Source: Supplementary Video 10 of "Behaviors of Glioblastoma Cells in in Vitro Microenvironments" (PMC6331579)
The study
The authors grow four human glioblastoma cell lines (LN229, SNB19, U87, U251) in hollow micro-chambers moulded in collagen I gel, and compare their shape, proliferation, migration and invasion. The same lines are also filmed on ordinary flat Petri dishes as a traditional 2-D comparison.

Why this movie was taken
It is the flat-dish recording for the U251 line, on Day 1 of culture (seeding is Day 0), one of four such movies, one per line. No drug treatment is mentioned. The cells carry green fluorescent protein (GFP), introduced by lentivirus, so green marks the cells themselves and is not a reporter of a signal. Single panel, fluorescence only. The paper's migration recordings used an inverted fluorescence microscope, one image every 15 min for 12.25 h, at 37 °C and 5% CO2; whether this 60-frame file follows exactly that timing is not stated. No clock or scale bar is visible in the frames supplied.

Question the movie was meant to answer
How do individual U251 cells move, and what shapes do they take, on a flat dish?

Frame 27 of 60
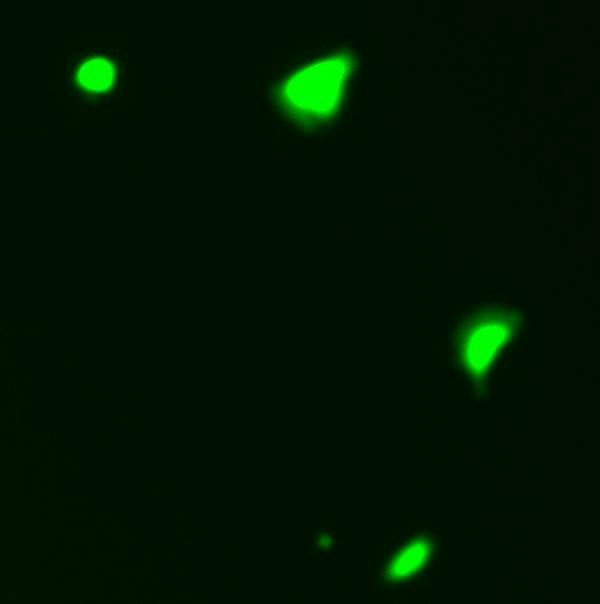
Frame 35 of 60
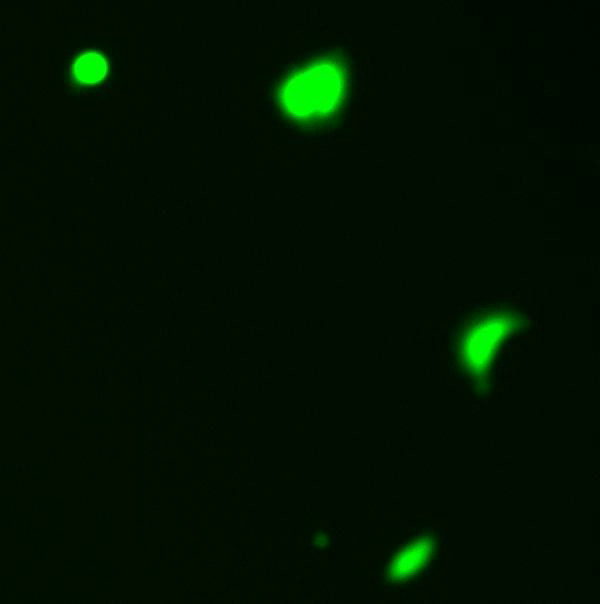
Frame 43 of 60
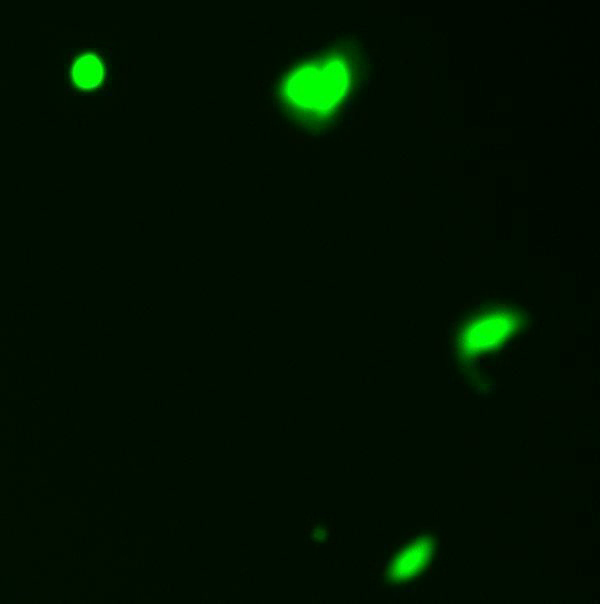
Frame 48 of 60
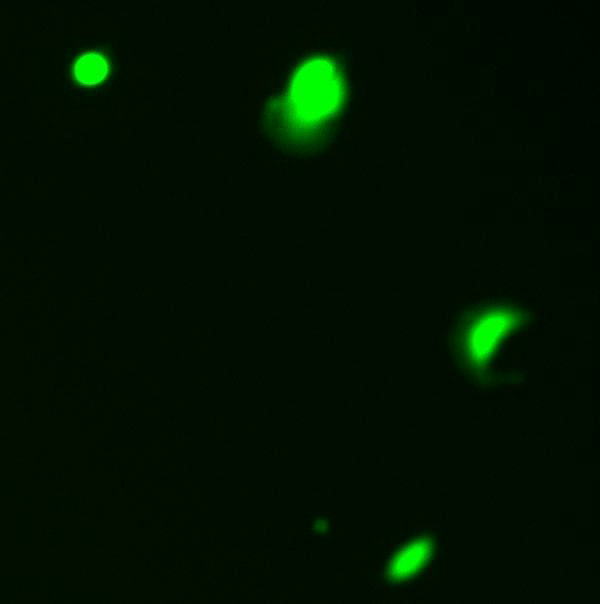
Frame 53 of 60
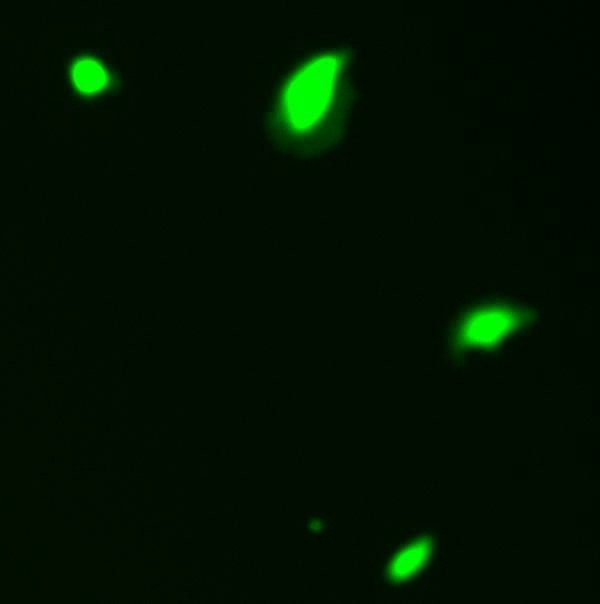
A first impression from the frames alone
The tail repeatedly empties and refills while the body keeps part of each forward shift. Frames: thick cytoplasm leaves the tail at about 29, 42-43 and 52-53. A dim strand or tail is then seen again (31, 43-44, 54), and the crescent refills by 33-35, 46-48 and 58. The body ends closer to the original fan side. Knowledge: rear adhesions can resist detachment while actomyosin moves the body. Inference: the cell may advance by partial recoils without ever releasing its rear, a ratchet-like mode different from a simple protrude-then-detach cycle. Three cycles in one cell do not establish regularity.

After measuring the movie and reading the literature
A brain tumour cell advances in jerks
In one human glioblastoma cell on a flat dish, three tail losses each came with a forward jump of the body, only part of each jump was kept, and a thin tail was seen again one or two frames later.

First, what could not be tested or went against the idea. Whether the rear ever lets go needs a membrane or adhesion label and faster frames; this file has only cytosolic GFP and no clock. In two of three events the tail zone falls to empty-dish level (frames 42 and 53), against a rear that always holds a visible strand. A strand like one seen in frame 8 would still have shown at late-frame blur; a thinner one might not. The kept shift is also smaller than plateau averages suggest: 2.2, 5.0 and 2.1 pixels in the raw track, against an ordinary step of 1.65. A partial emptying at frame 26 had its own jump, and part of the first apparent gain belongs to it. Once breakpoints are counted, a stepped track is only weakly preferred over steady advance.

What is seen, in one of four cells, is a coincidence of tail loss and body jump in 3 of 3 full emptyings. The tail vanishes at frames 29, 42 and 52-53 and a thin one is visible again at 30, 43 and 54. The three largest upward steps of the raw whole-cell centroid among 39 fall at 29, 42 and 52. The two steadier neighbours do not move with it, so stage drift is excluded as the cause. The fan-side contour steps forward too, though saturation leaves room for shape change. The body then slides partly back.

The returning tip lies 0.7 to 4.0 pixels from its averaged former place, but 6.9 and 8.9 from the last tailed frame in two events, and ordinary scatter reaches 11.4. Over the interval the tip moves forward about as far as the body. The new process can also leave from a different corner. This fits release or drainage followed by re-spreading as well as it fits a held rear.

The likely reading is ordinary discontinuous crawling, described for fibroblasts in PMC10881163, with a detach-and-step model in PMC3523968. Attraction to a cell's own footprint (PMC8257581) could explain the return but is untested here. No other movie viewed shows the full cycle; one U87 cell shows a thread left and refilled, by eye. The source paper gives only pooled speeds and static shapes for the dish. What remains as new is one cell and three events.

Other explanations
The first three divide the question of what happens at the rear.
1. Rear never released (the reader's ratchet): about 20%. For: the tip returns near its old place. Against: tail zone at background in 2 of 3 events (f42, f53), faint signal left at f29 and f52; tip creeps forward with the body (20).
2. Full detachment and a new process: about 40%. For: at f43 and f54 a dim process leaves the lower-left corner and arcs in, unlike the old straight tail; a stub is there at f53. Against: similar end point, though this is within ordinary tip scatter for some pairings (40).
3. Return along an unseen fibre or deposited footprint: about 40%. For: fibres and a bead near that place at f6-12, U87 thread (21). Against: tip match 6.9-8.9 px when the last tailed frame is used (40).
Separate rivals:
4. Focus or exposure artefact: under 5%; edges are not blurrier in emptied frames.
5. Drift or splice: under 5% for the jumps (40); frame 40 black hides only the onset of event 2.
6. Shape change without real translation: about 30%. Saturated, blurred contours can move with thickness; the fan-side contour moves at four thresholds (29), which argues against it but does not settle it.
7. Steady slow advance with noise plus brief tail retractions, no ratchet: about 30% for the kept shift, given kept gains of 2.2 and 2.1 px in 2 of 3 events (40).

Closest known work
PMC10881163 (opened), the nearest: fibroblasts 'migrate discontinuously' with 'irregular, abrupt retractions of a narrow trailing edge', often passive on adhesion release. Same: jerky, tail-coupled motion. Left as new: only that one U251 cell does it three times and a tail reappears near the old place.
PMC3523968 (opened): model of repeated 'walking' with a rear that holds to a critical stress, then detaches. Theory, no backward re-extension.
PMC8257581 (opened): cells are drawn back to self-deposited footprints; MDCK, whole-cell reversals.
PMC9395190 (opened): protrusion/retraction cycles at both ends with a stick-slip link; 3D matrix.
PMC3086868 (opened): keratocytes; cites oscillatory trailing-edge retraction.
PMC5809563 (opened): U251 on nanofibres; no match for stick, recoil, retract, tail, saltatory, sling or snap.

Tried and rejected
Drift as cause of the jumps (raw track and three neighbours). Defocus hiding the tail. My own first claim that most of each jump is kept: rejected by local before/after comparison. Tip return as strong evidence of an anchor: weakened by the last-frame comparison and ordinary tip scatter. Regular period: intervals 13 and 10 frames from three events, not claimed.

